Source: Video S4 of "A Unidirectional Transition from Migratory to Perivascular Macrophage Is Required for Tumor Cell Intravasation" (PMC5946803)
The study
The authors follow tumor-associated macrophages and the monocytes that give rise to them in the MMTV-PyMT mouse model of breast cancer, using timed labelling, depletion and intravital imaging, to learn how macrophage subsets in different parts of the tumor relate to one another.

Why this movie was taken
It is an example of intravital multiphoton imaging of a surgically exposed mammary tumor in a living, anaesthetised mouse, 2 days after injection of liposomes carrying the fluorescent dye DiI into the tail vein. Phagocytic cells take up the liposomes. Red: DiI. Dark blue: collagen fibers. Green: tumor cells. The caption mentions no separate macrophage or blood vessel marker. The exact genotype is not given; the paper describes PyMT mice with eGFP-expressing tumors, which would fit the green. Single panel, 27 frames; no frame interval, clock or scale bar is given.

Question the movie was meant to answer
Where are the DiI-labelled cells relative to the tumor cells and collagen fibers at this time after injection, and how do they behave over the recording?

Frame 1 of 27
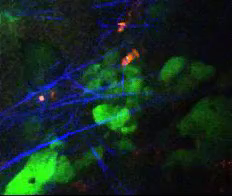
A PyMT mammary tumor grows as groups of carcinoma cells set in collagen-rich stroma, fed by vessels that deliver monocytes, which can leave the blood and mature into macrophages. Liposomes given by vein first meet phagocytes in or beside the circulation. Once they are engulfed, the lipid dye DiI tends to persist in endosomes and lysosomes, so two days later it reports a cell's past uptake, not its identity. A labelled cell here could be a monocyte that took up dye in the blood and then entered the tissue, or a macrophage that captured liposomes near a vessel; no vessel marker separates the two. The recording tests where such cells sit and whether they travel.

At the start, DiI-positive cells are few and lie mostly in stroma. The largest, elongated and unevenly filled as expected for dye held in vesicles, touches the upper edge of a tumor-cell cluster beside a thin fiber. Another lies along a fiber farther from that cluster, and two small bodies, perhaps parts of cells crossing the focal plane, sit within the collagen meshwork. Long collagen bundles run between and over the tumor nests, giving cells possible tracks. Tumor cells are packed in rounded groups and vary in brightness, partly through depth. Motility cannot yet be judged.

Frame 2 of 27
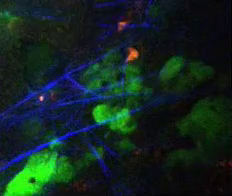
The largest DiI-positive cell reshapes without leaving its place at the margin of the tumor-cell cluster. Its elongated, lumpy body has become compact at the end farther from the cluster, with only a thin tapering extension still pointing to the tumor cells and the nearby fiber. Dye-filled vesicles move with the cytoplasm, so the cell has probably drawn its contents toward one end by actomyosin contraction, as macrophages and monocytes do when they probe or retract a protrusion. DiI marks mainly those vesicles, so unlabelled protrusions could extend beyond what is seen. A small focus change could contribute, since some fibers sharpen and others fade.

The other labelled cell along its fiber and the two small bodies in the collagen meshwork stay put, as do the tumor nests and main collagen bundles. The change is therefore local to one cell, not tissue drift, but it shows shape change rather than migration.

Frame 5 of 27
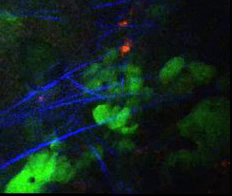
The DiI-positive cell at the cluster margin now crawls a short way, so the reshaping seen earlier was probably part of a repeated probing and crawling cycle. Its labelled contents first round up into a compact, bright body while a dim lobe, probably a protrusion still poor in dye-filled vesicles, appears on the side toward the neighbouring tumor cell. The contents then stretch toward that lobe along the tumor-cell edge and finally gather there, with a dim extension trailing away from the cluster. Actin-driven protrusion followed by actomyosin contraction would explain this order. The net move is roughly one body width, and the cell remains at the margin; nearby tumor cells hold position, arguing against drift.

The labelled cell along the other fiber stays in place with only small changes in outline, but dims. In the collagen meshwork one small DiI body dims and the other disappears, but several fibers fade too, so a depth shift is likelier than departure or dye loss.

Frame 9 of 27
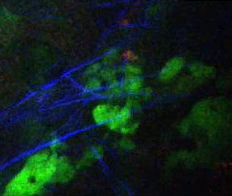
The DiI-positive cell at the margin turns back toward the tumor cells and comes to lie close to where it began, so its net progress over the recording so far is small. Its labelled contents first push a short process toward the cluster while the extension pointing away is drawn in. The body then narrows behind that process, and finally the vesicles spread into a broad, lobed patch over the notch between two tumor cells at the cluster's edge, where a thin fiber begins. Actin-driven extension followed by contraction of the rear would give this sequence. The cell moves a little under one body width while the tumor cells hold position, so the move is its own, but it undoes much of the previous step. An out-and-back path suits local exploration better than a steady pull; the fiber or tumor-derived chemoattractants such as CSF-1 could still act on it, but neither can be tested here.

The cell also dims. Spreading vesicles could contribute, but the stationary cell along the other fiber fades too as nearby collagen sharpens, so a focus shift is likely and dye loss need not be invoked. The small body in the collagen meshwork fades without leaving its place.

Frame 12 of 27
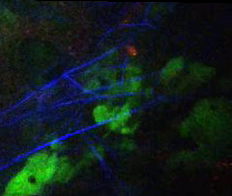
The DiI-positive cell at the cluster margin does not go on into the tumor nest. It draws in the broad front it had spread over the notch, then backs off about half a body width toward the stroma. Its labelled contents first gather into one compact body beside the tumor cells, then split into a brighter part there and a dim lobe on the stromal side. They end as a short body displaced toward that lobe, which fits a new protrusion followed by contraction. The neighbouring tumor cells hold position, so the reversal belongs to the cell. This second reversal supports local patrolling of the border. The cell is brighter again at the end, which fits changing depth or regathered vesicles better than loss of dye.

A bright DiI body appears in the stroma far from this cell for one frame, with a second, dimmer one near it at the edge of the view in the same frame. They could be labelled cells or debris carried through a vessel, though a brief artefact is possible. The labelled cell along the other fiber stays in place and remains faint.

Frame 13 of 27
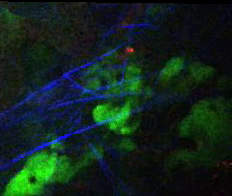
The DiI-positive cell at the cluster margin keeps reshaping but hardly travels. Its labelled contents draw together from an oval body into a small, bright, flattened clump, shifted by less than a body width, while a much dimmer patch lies beside it toward the end of the thin fiber. Probably most dye-filled vesicles have gathered in one part of the cell as it contracts, and the dim patch is a thin, vesicle-poor lobe, though it could be another labelled cell out of focus. This fits continued probing at the border, with neither entry into the nest nor departure.

The main tumor nests and collagen bundles hold their places. Some tumor cells look sharper while parts of several fibers fade, so a small depth change is likelier than cell movement or matrix remodelling, and may also exaggerate the clump's compaction. The labelled cell along the other fiber is now barely detectable, probably for the same reason.

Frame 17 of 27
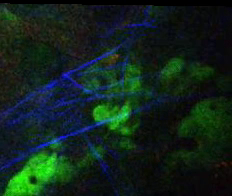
The DiI-positive cell stops hovering at the cluster's tip and crawls along its upper border, into the narrow space between the oblique collagen bundle and the tumor cells. Its compact clump first spreads toward the place where the dim patch lay, which supports reading that patch as the cell's own vesicle-poor leading lobe. The labelled contents then shift over and gather, and finally stretch into an elongated body roughly parallel to the bundle. The cell covers about two body widths in one direction, its most sustained travel so far, so the local patrolling inferred earlier was only a pause. Probably actin protrusion leads, contraction brings up the rear, and the collagen steers, though the cell could simply be following the tumor surface.

DiI dims and now overlaps with tumor-cell signal. The cell may lie above or below a tumor cell or have engulfed tumor material; the overlap alone does not show invasion of the nest. The tumor nests and main bundles stay put, ruling out drift.

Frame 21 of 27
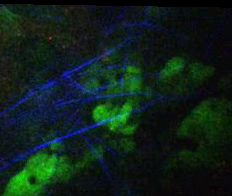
The DiI-positive cell keeps crawling along the cluster's upper border, then turns toward the oblique collagen bundle. Its labelled contents advance nearly another body width in the same direction and gather close to the bundle. They then narrow while a dim streak appears on the stromal side of the bundle, and end as a weak signal lying partly over the bundle and partly beside it. Probably the cell has sent a process across the bundle, above or below it, and its vesicles are following. The signal drops steeply meanwhile. Thinning of the labelled contents, a position at a different depth from the imaged plane and slow loss of focus could all contribute, and bleaching is possible. The tumor cells it leaves stay in place and visible, so tissue drift does not explain the change. Nothing shows that it entered the nest or died.

In the stroma far from this cell, DiI bodies appear at different places for single frames. Together with the earlier sighting, this makes labelled cells or debris passing in blood likelier than resident macrophages crawling, though without a vessel marker noise cannot be excluded. Small DiI puncta near the large tumor nest remain roughly in place, perhaps vesicles of a stationary phagocyte.

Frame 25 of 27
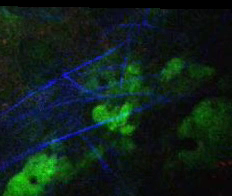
The crawling DiI-positive cell appears to cross the oblique collagen bundle, from the tumor-cell border into the stroma on its other side. Its faint signal lies first over the bundle, then along the bundle's stromal edge, and last farther out, shifting a little more than one body width in all while the nest side empties. This ordered shift at one place along the bundle fits a cell drawing its vesicles after a process that had passed over or under the fibers; whether it squeezed through them cannot be told in a single plane. The signal is weak and near the noise limit at the end, so the crossing is probable rather than certain. If so, the cell leaves the tumor margin instead of entering the nest.

Small DiI puncta beside the large tumor nest persist as a short row, sometimes dim and clearer again at the end. This supports vesicles in a phagocyte that stays put at that border, in contrast to the crawling cell. Another bright DiI body appears far out in the stroma for a single frame, as before, so passage in blood remains possible but unproven.

The tumor nests and main collagen bundles hold position. A small tumor-cell profile beneath the long lower bundle fades as nearby fibers change sharpness, pointing to depth shift rather than tumor-cell migration.

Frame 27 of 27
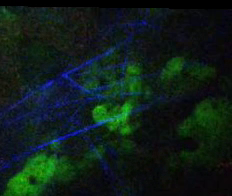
The system shows no new DiI-positive cell movement as the recording ends. The cell that probably crossed the oblique bundle fades into the stromal background beyond it, so its later path is lost; a faint tint in the notch of the tumor-cell cluster is too close to noise to count as its reappearance. The DiI puncta beside the large nest stay in their row, though dimmer, which still fits vesicles held by a stationary phagocyte. The small tumor-cell profile beneath the long lower bundle becomes clear again in the same place, supporting the earlier reading that depth shift, not migration, made it fade.

Over the whole movie, labelled cells are sparse and lie in stroma or at tumor-nest borders. One probes, reverses, crawls between collagen and tumor cells and probably passes across the bundle into stroma, while others hardly move. Two days after uptake, then, at least one phagocyte is motile at the tumor margin. Whether it is a monocyte or macrophage, and whether such cells enter nests, remains unresolved here.

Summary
Phagocytes in a PyMT mammary tumor live among carcinoma nests and collagen. Those that engulf intravenous liposomes keep DiI, probably in endosomes and lysosomes, so the dye reports past uptake. Two days later, labelled cells are few and lie in stroma or at nest borders (frame 1).

One DiI-positive cell at the margin of a tumor-cell cluster reshapes in place (frame 2), shifts about a body width (frame 5), then returns almost to its starting point (frame 9). It backs off again (frame 12), compacts (frame 13), then crawls about two body widths along the cluster's upper border beside an oblique collagen bundle (frame 17). It goes on nearly another body width, then reaches the bundle (frame 21). Its weakening signal passes from the nest side, over the bundle, to the stromal side (frames 21 to 25), so it probably crosses before fading out (frame 27). This sequence fits actin-driven protrusion and rear contraction, though neither was imaged. Other labelled bodies stay put or fade, probably through a slow focus shift. Tumor nests and main bundles hold position. Without a frame interval, no speed can be given.

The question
The movie answers this partly. On position it is fairly clear for this one plane: DiI-labelled cells lie along or among collagen fibers, or at tumor-nest edges (frames 1 and 5). None is convincingly inside a nest; overlap with tumor-cell signal in frame 17 could be a difference in depth.

On behavior, one cell probes, reverses and crawls at the tumor margin (frames 2 to 20) and then probably leaves it across a collagen bundle (frames 21 to 25), while a cell along another fiber stays in place until it fades (frames 1 to 13). One tracked cell, with no monocyte, macrophage or vessel marker, cannot show what is typical or which cell type it is.

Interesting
First, the crawling cell goes out and back, then makes a sustained run between collagen and tumor cells and seems to cross the bundle. This could be contact guidance followed by a turn, or following of the tumor surface. The change of behavior is fairly sure and the crossing probable; their cause is a guess. In another movie of the same study, a cell that probably carries DiI also stretches and travels along a collagen bundle. Tracking many cells in z-stacks, with CSF1R or integrin blockade, would test it.

Second, small DiI puncta stay in a row beside the large right-hand nest while the other cell travels. Motile and sessile phagocytes may coexist, perhaps recent arrivals and settled macrophages. Confidence is low, since the puncta could be cell-free dye. A macrophage reporter, or staining the same region afterwards, would tell.

Third, a small, round, dark void persists inside the brightest tumor nest from frame 1 to frame 27. It might be a vacuole, a small lumen, or an unlabelled host cell without DiI. Its persistence is sure, its identity unknown. Nuclear, membrane and CD45 labels in z-stacks would separate these.

